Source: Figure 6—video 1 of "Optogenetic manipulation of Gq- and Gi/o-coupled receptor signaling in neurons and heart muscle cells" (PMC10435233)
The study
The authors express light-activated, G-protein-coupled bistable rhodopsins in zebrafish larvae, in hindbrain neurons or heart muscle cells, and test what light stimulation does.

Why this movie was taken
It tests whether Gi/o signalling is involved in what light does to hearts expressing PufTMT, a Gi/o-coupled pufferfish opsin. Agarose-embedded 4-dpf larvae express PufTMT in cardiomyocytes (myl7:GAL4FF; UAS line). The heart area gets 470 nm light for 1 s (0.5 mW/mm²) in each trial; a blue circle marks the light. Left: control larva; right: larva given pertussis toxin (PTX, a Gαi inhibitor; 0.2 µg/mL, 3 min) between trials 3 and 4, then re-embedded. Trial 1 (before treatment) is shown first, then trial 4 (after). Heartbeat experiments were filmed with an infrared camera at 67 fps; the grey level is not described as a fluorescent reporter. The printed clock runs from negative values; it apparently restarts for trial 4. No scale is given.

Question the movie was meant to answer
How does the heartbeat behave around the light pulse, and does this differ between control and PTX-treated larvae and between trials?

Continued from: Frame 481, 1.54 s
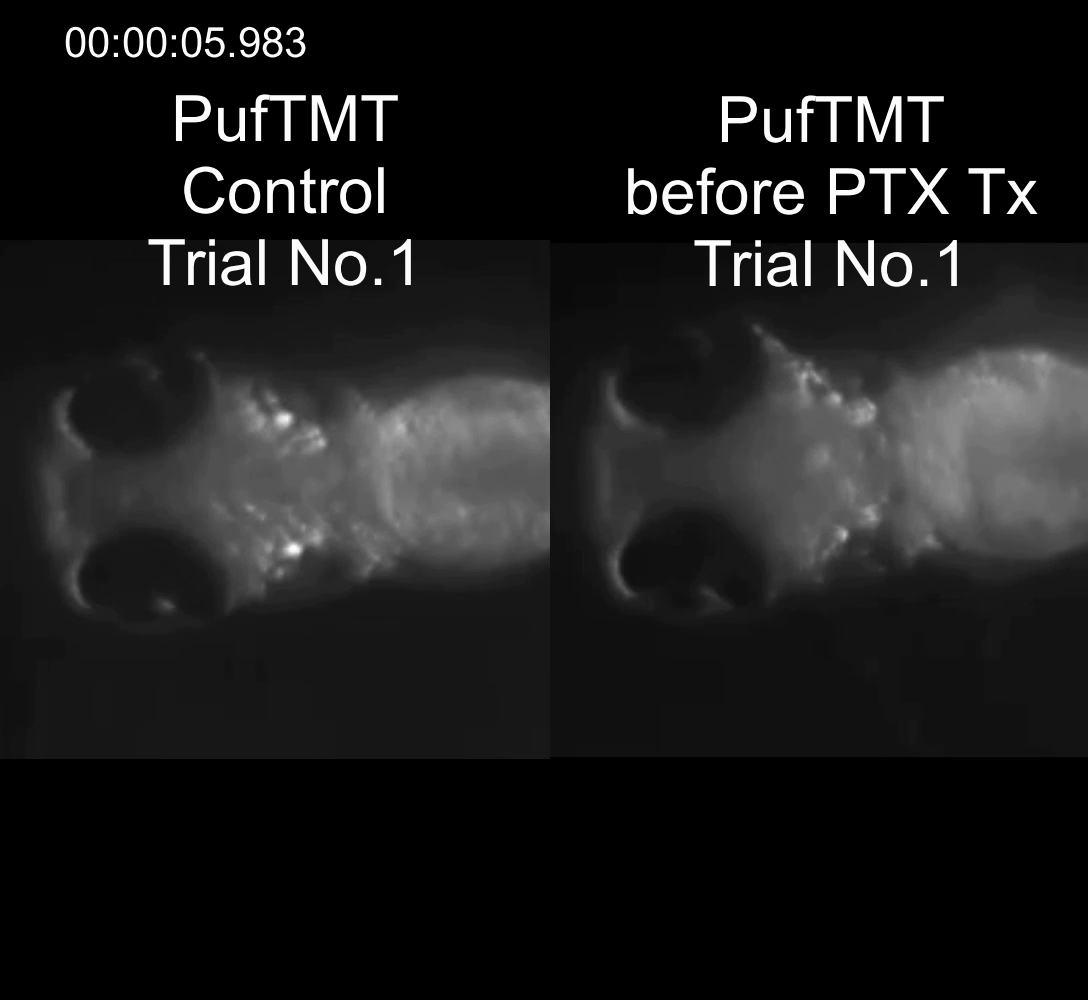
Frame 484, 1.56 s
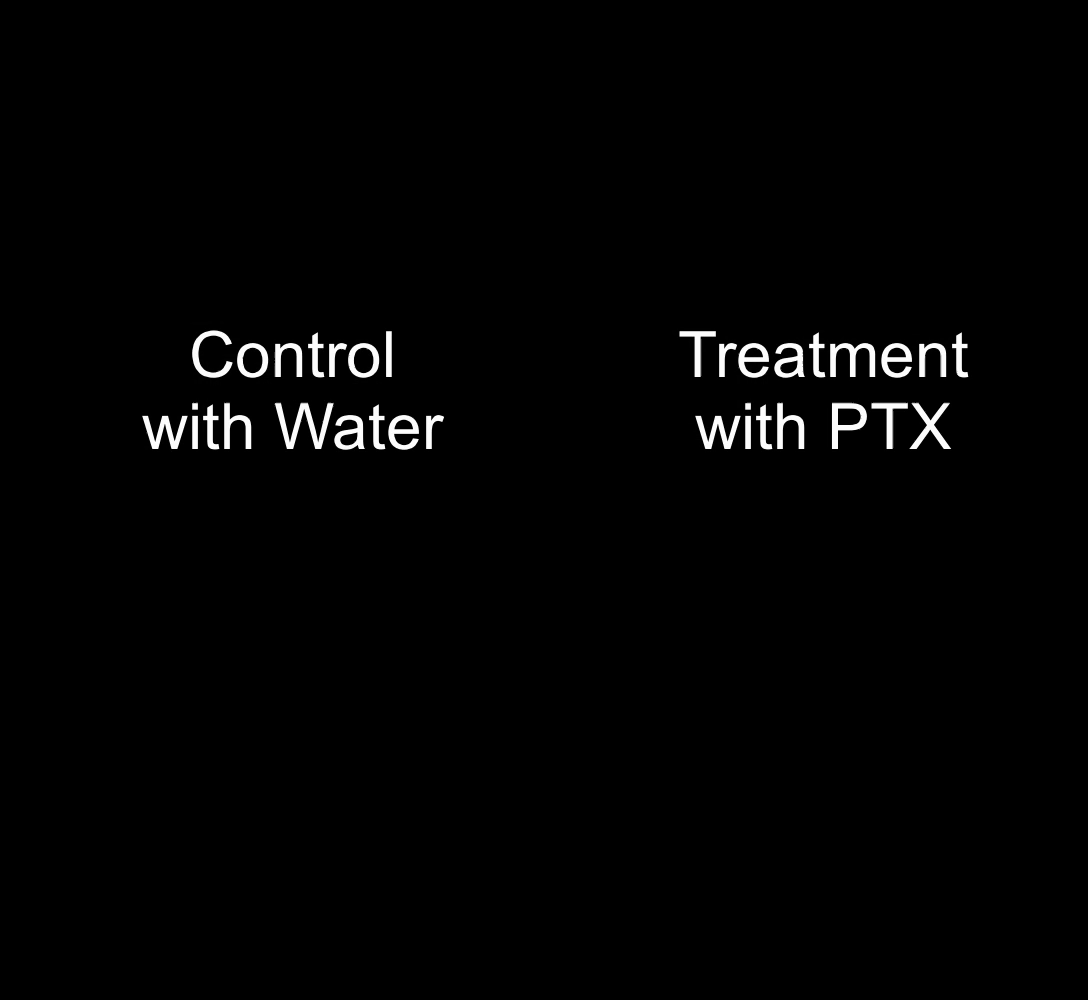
Trial 1 ends with neither heart visibly restarted: the tissue over both hearts is unchanged to 6.016 s, about 5 s after the light went off. Recovery from this pulse therefore lies outside the clip, and trials 2 and 3 are not shown.

The card now marks the treatment, water for the control and pertussis toxin for the other larva. In other cells, the toxin's B subunits bind surface sugars, the toxin travels back to the ER, and its A subunit enters the cytosol and ADP-ribosylates a cysteine near the Gαi/o C-terminus. PufTMT could still absorb light but would no longer activate Gi/o. This usually takes an hour or more, so a 3-minute exposure may block only part of the pool, depending on the undisclosed delay.

The water control tests whether handling, re-embedding or repeated illumination alone weakens the response. If Gi/o is needed, only the treated heart should largely keep beating through the next pulse.

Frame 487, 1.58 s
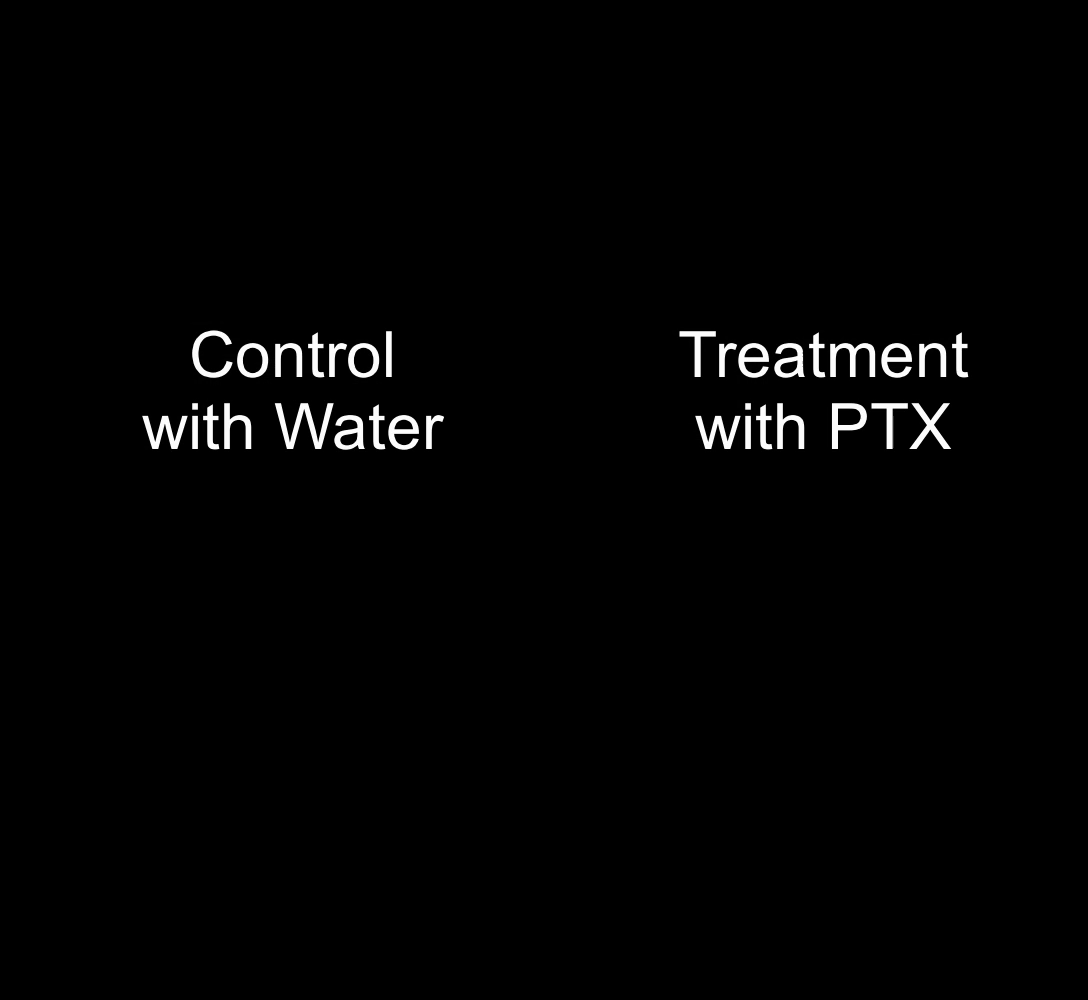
Neither heart can be observed here, because the treatment card is unchanged and gives no new evidence about the beat. The clip skips the treatment, the re-embedding and any recovery from the earlier pulses.

For trial 4 to be a fair test, both hearts must first be beating spontaneously again, which would mean that PufTMT and its G proteins have largely returned to rest. The baseline before the next pulse should show this. A beating treated heart would also argue against the toxin or handling simply having damaged the pacemaker. If that heart still stopped under light, incomplete Gαi/o modification would be one explanation, and coupling through toxin-insensitive Gz another.

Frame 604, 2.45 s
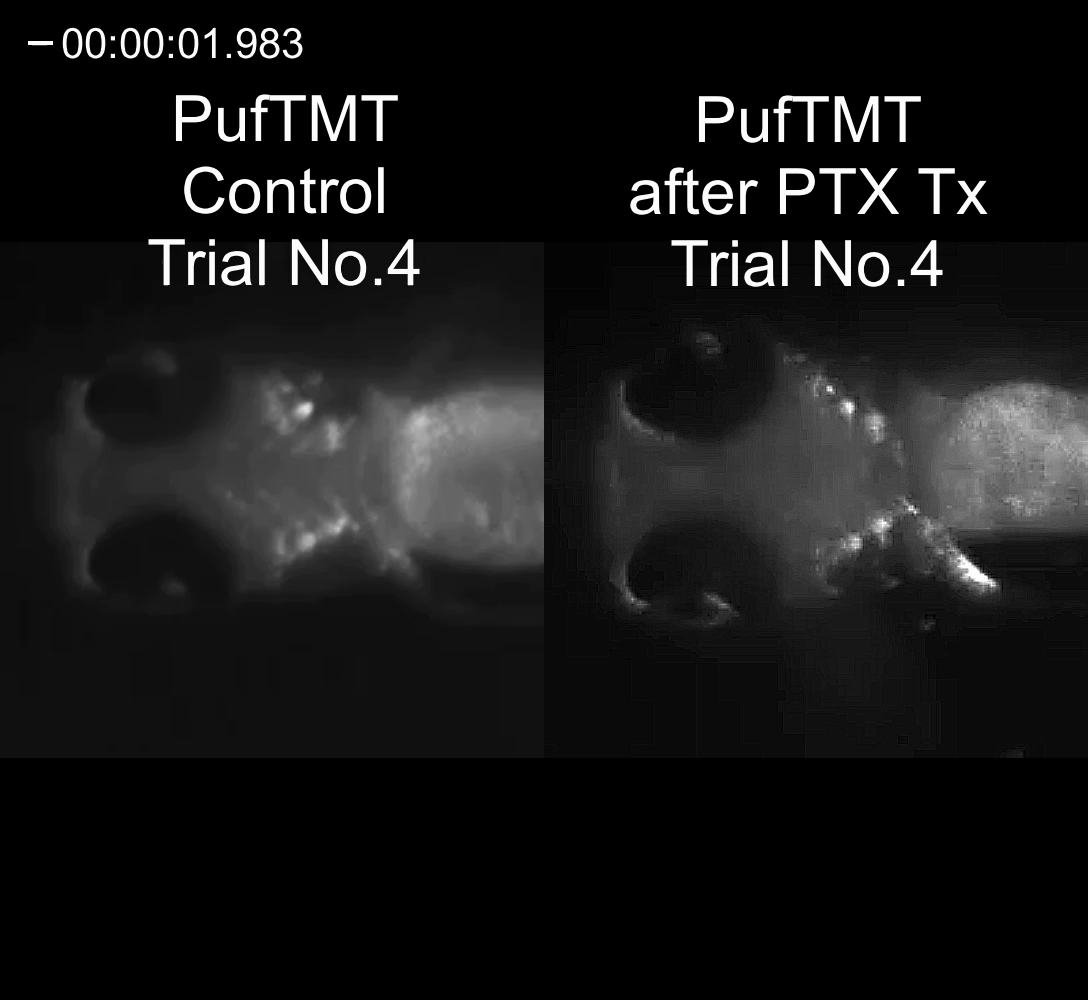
Both larvae are back in an unstimulated state, but the heart on the right now belongs to a toxin-treated animal. The restarted clock reads about 2 s before the trial 4 pulse, and no light marker is present. The head, throat and yolk look intact in both larvae, with no obvious swelling over the heart, so neither handling nor toxin has caused gross damage. One frame cannot show whether either heart is beating.

In the treated larva, some Gαi/o is probably ADP-ribosylated and can no longer couple to PufTMT. This should leave the pacemaker itself largely intact, because spontaneous depolarisation does not need Gi/o. The toxin could even quicken the beat by removing vagal muscarinic braking, although that control is still immature in zebrafish at this age. The control should retain full coupling. Because re-embedding changes each larva's pose and lighting, each heart's movement is best judged against its own baseline in this trial.

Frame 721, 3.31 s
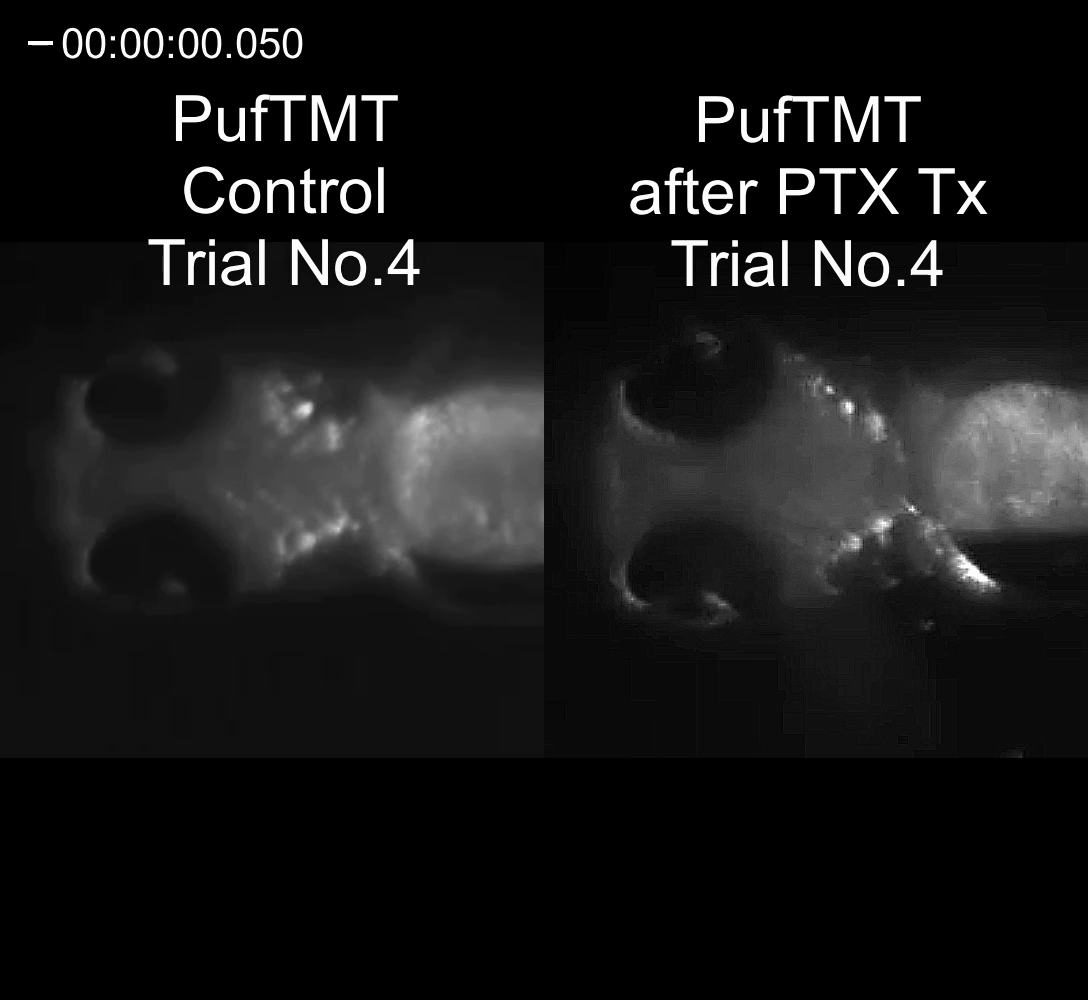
Both hearts have regained their own rhythm before the trial 4 pulse, and each has returned to its earlier rate. From about 2 s to 50 ms before zero, tissue over the control's heart shifts about every 0.38 s (roughly 2.6 beats per second). In the treated larva, a small area of throat between the reflective patches shifts about every 0.43 s (roughly 2.3 per second). Both movements are fainter than in trial 1, probably because re-embedding changed pose and lighting, but they recur regularly while the eyes hold still. The quicker flicker of the glint beside the treated larva's yolk does not follow this rhythm and is probably a fin or skin movement, or compression.

Gi/o signalling from the earlier pulses must therefore have decayed enough for the pacemakers to reach threshold. The toxin has spared the treated pacemaker and has not quickened it, which argues against much tonic Gi/o braking of the heart at this age. The treated heart now has a firm baseline, so either arrest or continued beating under light can be interpreted. No light has arrived yet.

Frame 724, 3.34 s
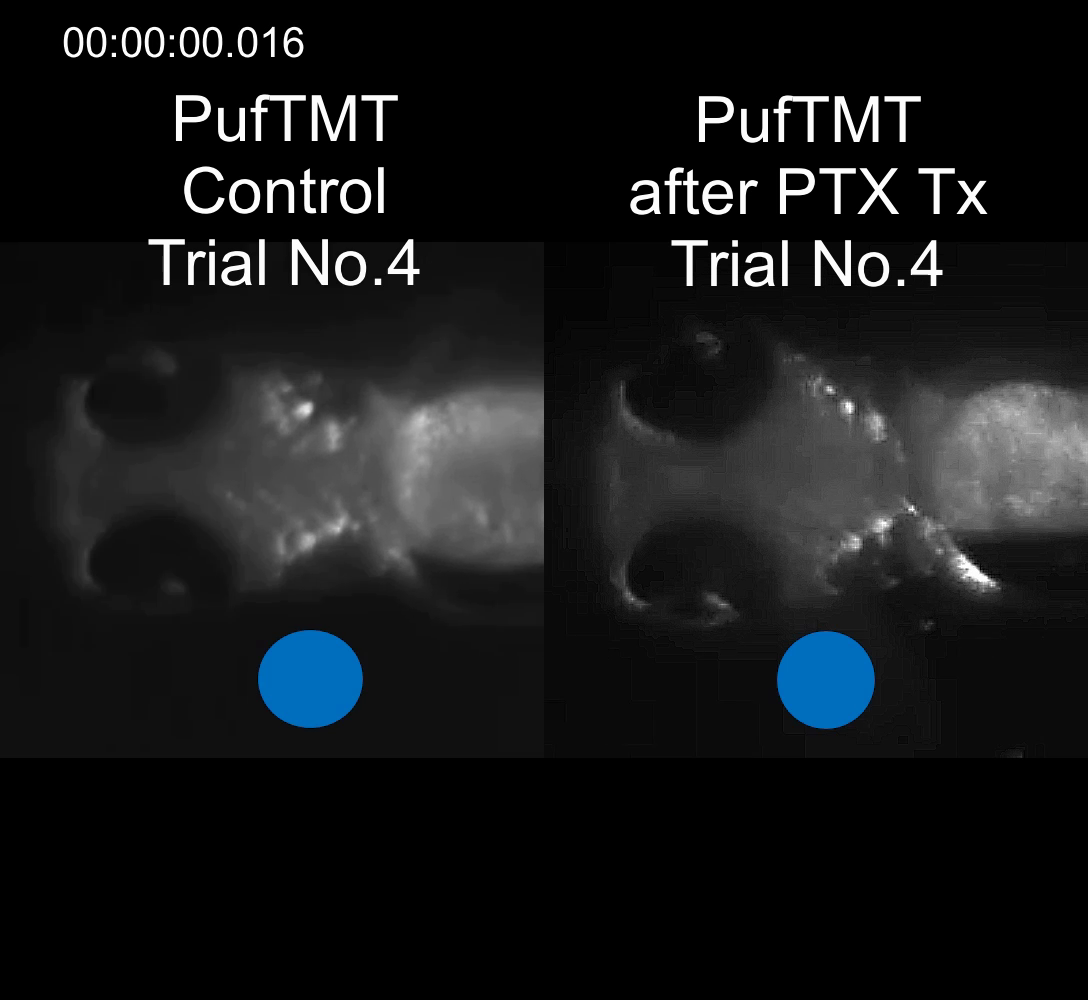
The trial 4 pulse has just reached both hearts, so PufTMT should be switching to its active state in the treated cardiomyocytes as well as in the control. Pertussis toxin modifies Gαi/o and leaves the opsin alone, so any difference between the two larvae should arise one step later, when active receptor meets its G protein. In the control, Gi/o can still exchange GDP for GTP and release Gβγ. In the treated heart, the ADP-ribosylated share of Gαi/o should stay bound to Gβγ and inactive, leaving fewer G proteins to open GIRK channels.

The light marker appears between 16 ms before zero and 16 ms after it, as the treated heart reaches the peak of one of its regular cycles. These 66 ms are too brief for either arrest or continued beating to show. The telling sign will be whether the treated heart keeps moving late in the pulse and afterwards.

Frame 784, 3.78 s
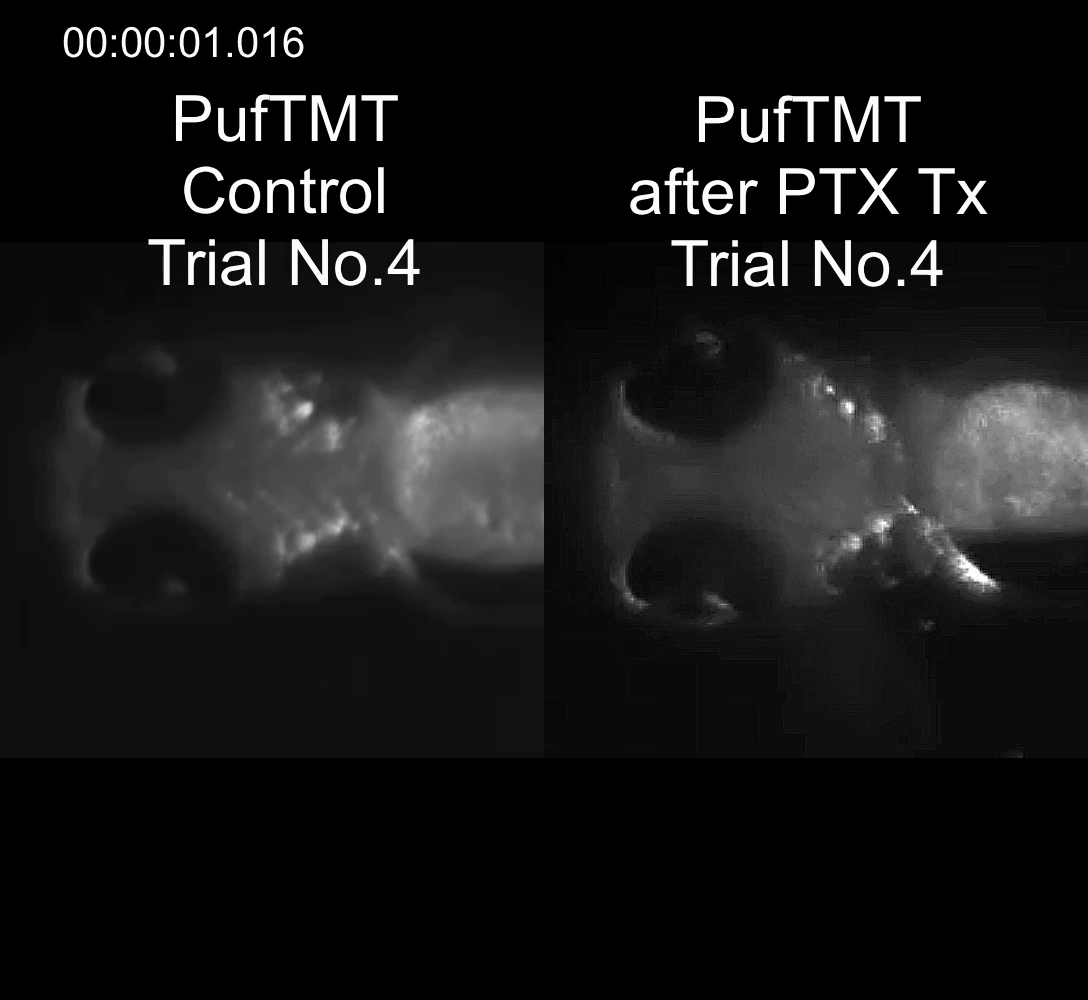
The two hearts part ways during this pulse: light stops the control, while the toxin-treated heart beats through it. The control still makes about two cycles after light onset, the last peaking near 0.65 s, and is still from about 0.85 s to the end of the pulse; the marker is gone by 1.016 s. The treated heart reaches further peaks near 0.43 and 0.93 s, so its interval stays close to half a second or less, with no clear slowing.

PufTMT is presumably active in both hearts, but only the control's cardiomyocytes appear to release enough Gβγ to open GIRK channels and silence the pacemaker. In the treated heart, too little Gαi/o can probably still couple to the opsin. Mouse stem-cell-derived cardiomyocytes behave alike: pertussis toxin nearly abolished the arrest caused by another Gi-coupled opsin (PMC8721037).

The control stops about half a second later than it did in trial 1. Some loss of active opsin or receptor desensitisation after repeated pulses could explain this, as could light reaching the re-embedded heart less well.

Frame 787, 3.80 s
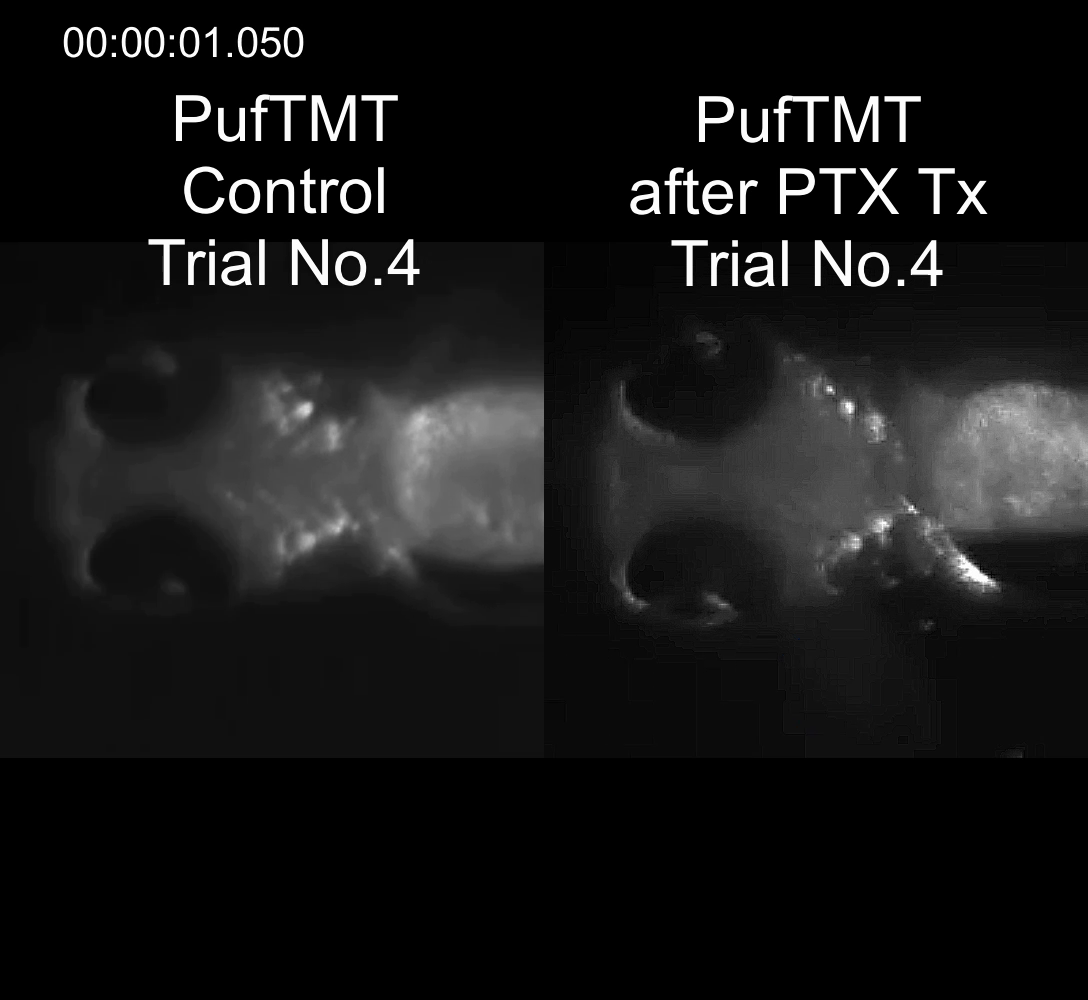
Darkness begins with one heart silent and one beating. From 1.016 to 1.050 s on the clock, the control stays still, as it has since about 0.85 s, and the treated heart is in the quiet part of its cycle after the peak near 0.93 s. The step lasts only 34 ms, less than a tenth of a normal beat cycle, so it adds no beat to the treated heart's count and little to the control's pause.

The end of the light matters differently in the two hearts. In the control, PufTMT that remains active in the dark should keep turning on Gi/o and hold the pacemaker below threshold. In the treated heart, that same lasting active opsin should find little Gαi/o able to respond, so the next beat should arrive on time, a little under half a second after the last.

